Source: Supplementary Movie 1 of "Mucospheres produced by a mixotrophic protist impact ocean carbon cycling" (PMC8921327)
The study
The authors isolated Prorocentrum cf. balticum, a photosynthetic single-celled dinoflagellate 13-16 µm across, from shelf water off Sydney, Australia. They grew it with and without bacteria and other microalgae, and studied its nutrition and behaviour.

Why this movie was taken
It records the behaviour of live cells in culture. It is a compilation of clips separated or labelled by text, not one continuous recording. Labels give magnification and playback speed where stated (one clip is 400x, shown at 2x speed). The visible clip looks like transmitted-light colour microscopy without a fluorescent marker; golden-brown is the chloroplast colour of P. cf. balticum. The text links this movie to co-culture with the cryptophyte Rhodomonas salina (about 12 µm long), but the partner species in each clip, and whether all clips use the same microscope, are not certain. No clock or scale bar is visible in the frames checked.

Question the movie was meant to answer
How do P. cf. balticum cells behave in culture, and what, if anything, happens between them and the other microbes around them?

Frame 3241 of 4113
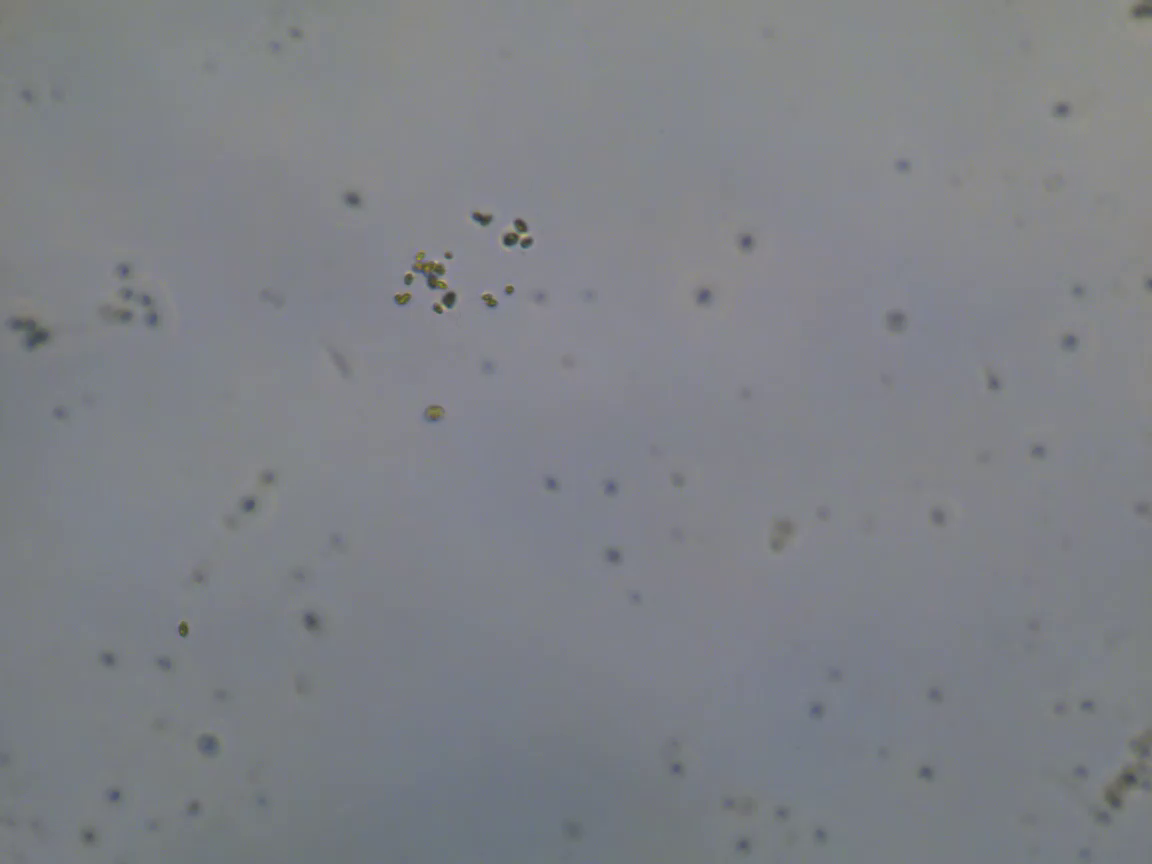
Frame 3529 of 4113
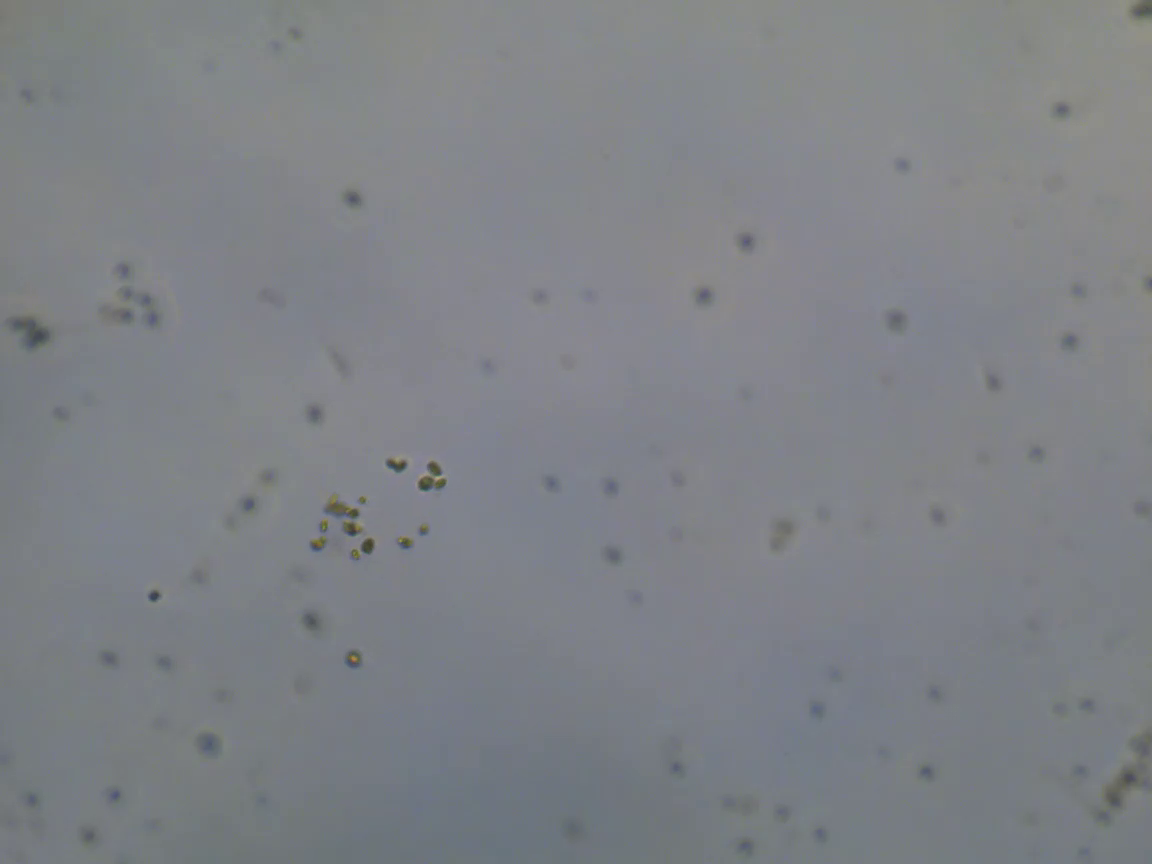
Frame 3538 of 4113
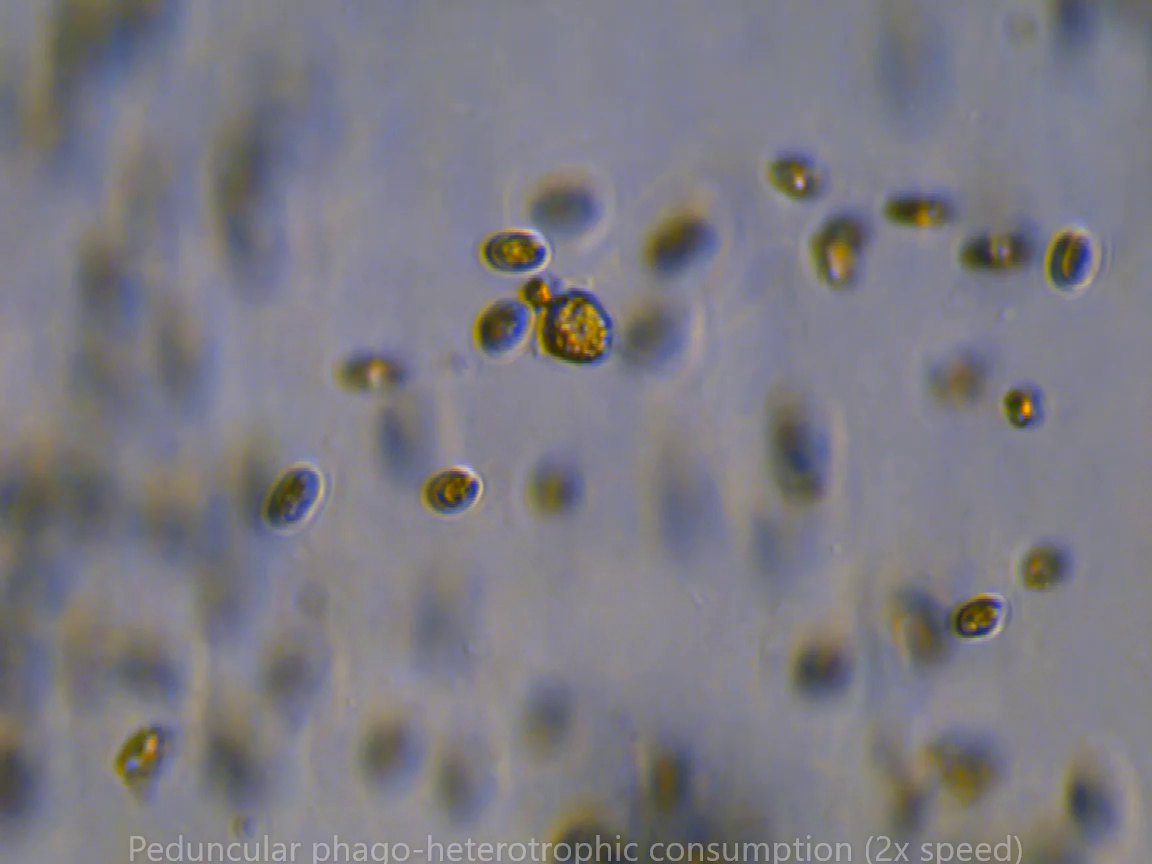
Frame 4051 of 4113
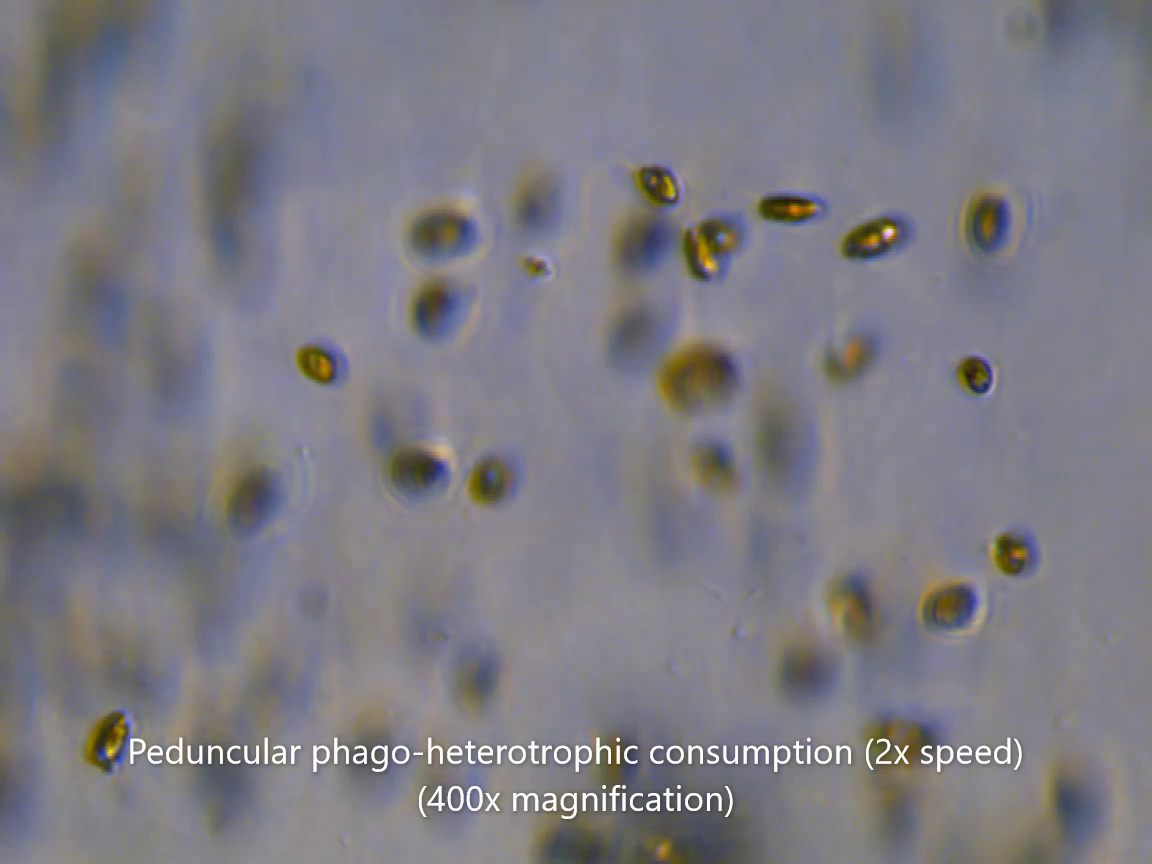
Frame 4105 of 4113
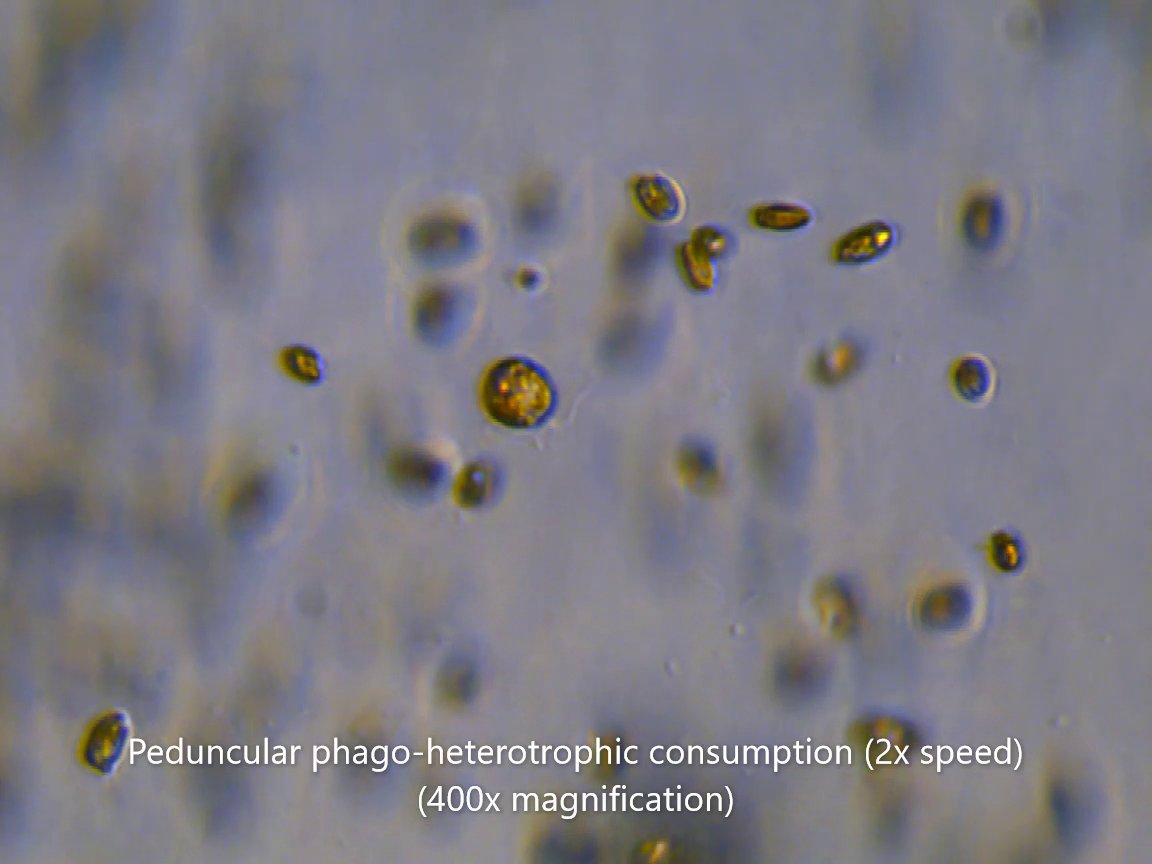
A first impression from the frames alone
A row of held algae moves as one unit toward the feeding cell and nearly stops as the meal ends. Seen: four neighbouring algae keep their mutual spacing but shift together by almost two predator diameters between 3538 and 3988. This more than halves the nearest one's distance to the feeder, which itself barely moves. Most other algae shift the same way by only about a quarter to two thirds as much, and a fifth alga next to the row lags, so a gap opens. The row slows and is nearly still by 3988-4105, around the time the prey is emptied. Inference: a mucus strand may be shortening, relaxing, or being drawn in by the turning feeder, which would bring the next prey within reach. A sheared current or slow rotation of the gel is a serious alternative, because algae farther from the row generally move less and algae on the far side move away from the feeder. The notes recorded unequal drift but not this coherent row or its timing.

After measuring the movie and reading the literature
Feeding cell's jerks tug neighbouring prey closer
In one clip of a mucus-trapping alga draining a prey cell, a row of four other captured cells drifted closer along with much of the field and jumped toward the feeder in both of its two clearly visible jerks, which suggests, but does not prove, that they were tied to it by unseen mucus.

A small dinoflagellate holds many algae in a nearly invisible ball of mucus and drinks one through a short tube. The first reader saw four other captured algae move as one row toward the feeder. That is real: the row travels about 130 px, nearly two feeder diameters, with little change in spacing, and its distance to the feeder roughly halves.

The rest needs limits. This is one feeding clip with two clear jerks, and the cause could not be tested: there are no free beads, stained mucus, depth measurements or full-rate frames. Two blurred algae outside the row travel nearly as far, and much of the field creeps the same way. All slow with time; the row slows more than the median of the others, but nothing ties this to the meal's end. Drift or shear probably explains the creep, about two thirds of the row's travel.

The other third comes in two jumps, at 3641-3655 and 3851-3865. Among 68 intervals these four hold the only row steps above 7 px and the four largest changes in the feeder's image, when it is seen blurred and turning. A slightly smaller image change at 3550-3557 produced no jump, so the match is 2 of 2 for visible jerks but not a rule for every movement.

All four row algae step toward the feeder both times. In the first jerk four of five algae on the other side also step toward it, by 4-9 px; in the second they step 2-5 px. Of 20 algae tested, 11 and then 7 step at least 4 px toward the feeder, while two close ones hardly move. Drift, shear, rotation or a camera jump do not give this. The far-side algae mostly rebound; the row does not.

A mucus link is my preferred reading, but flow from the jerking feeder remains a serious rival. After release, the swimming cell jostles row and other algae alike. Step size falls weakly along the row, from only four cells. In a second clip, 7 of 13 chosen algae shift inward by up to 12 px when the owner leaves its perch and return afterward. Those were chosen after seeing motion, and the shift fluctuates. An earlier sample of that clip showed almost none. With a still owner, 6 of 6 algae stay put.

The paper reports hauling of whole traps by the flagellum. A study of relatives reports attachment, possible threads and short feeding jerks. In the parts read, neither reports other held prey jumping inward during a meal. Whether this helps the next meal is untested. Full-rate video with free beads and stained mucus would decide between a pull and a flow.

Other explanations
1. Flow made by the jerking feeder: about 35%, the serious rival. For: a relative drives currents through its trap; after release the swimming feeder shifts many algae by 5-18 px per interval both ways, row and others alike; response is graded, with F and L2 included. Against: near algae S and M hardly move, E and G drop to 2-4 px, the row does not rebound. Unknown depth weakens these objections.
2. Uniform drift, depth-dependent shear or slow gel rotation: likely (about 85%) for the slow creep, since one time course fits most tracks (first mode 99.6%, though that figure is flattered by all tracks being cumulative leftward motion; row residuals reach 15 px, and alga P fits poorly, R2 0.83). Cannot give the two-sided jumps. No full spatial shear-plus-rotation fit was run.
3. Camera jump or splice: rejected for the jumps.
4. Row algae jumping by themselves: about 5%; four would have to jump together with the feeder, twice.
5. Strand relaxing as the meal ends: not established; the row's excess speed fades, but the whole field slows too.

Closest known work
NEAREST: PMC10384473 (opened; P. pervagatum and P. cordatum). Same: mucus traps about 100-120 um, owner attached by longitudinal flagellum, rotating and jumping inside, peduncle feeding with motionless spells and short jerky movements of a few um, a possible far-reaching network of threads, currents that eddy prey in. Left as new: in the parts read, held prey are fixed with brief tremors, and feeder jerks are not tied to displacement of other held prey. Its videos were not available to me and might show it.
PMC8921327 (source, opened). Same: towing of the trap via the flagellum. Differs: hauling the whole trap through the water, not prey drawn inward during a meal.
PMC12125498 (opened by keyword only; names the species P. insidiosum): taxonomy and a summary of mucospheres; no such motion in passages returned.
Alexandrium pseudogonyaulax towed trap: known here only through the papers above; primary papers not found and not read.

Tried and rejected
First template tracks had misplaced start points; a check corrected them but slipped on tumbling cells; centroid tracks replaced both, with failed tracks T and Z excluded. Two feeder tracks disagree by up to about 30 px vertically (a check template, a check disk fit); the disk fit, which matches the image better, is used for direction. Prey-angle readings were too noisy in blurred frames to test winding-in. The distance-change column of a check includes feeder displacement and is not used. The first sample of the 100x clip found 7 of 8 prey with no net motion and one with 2 px; the later 13 cells were chosen after seeing some move, so that result is post hoc. An unbiased all-cell survey of that clip, a full shear-plus-rotation fit, and a search for free particles jumping beside the row were not run before the call budget ran out. Only every 7th frame exists, so which moves first in a jerk cannot be seen.

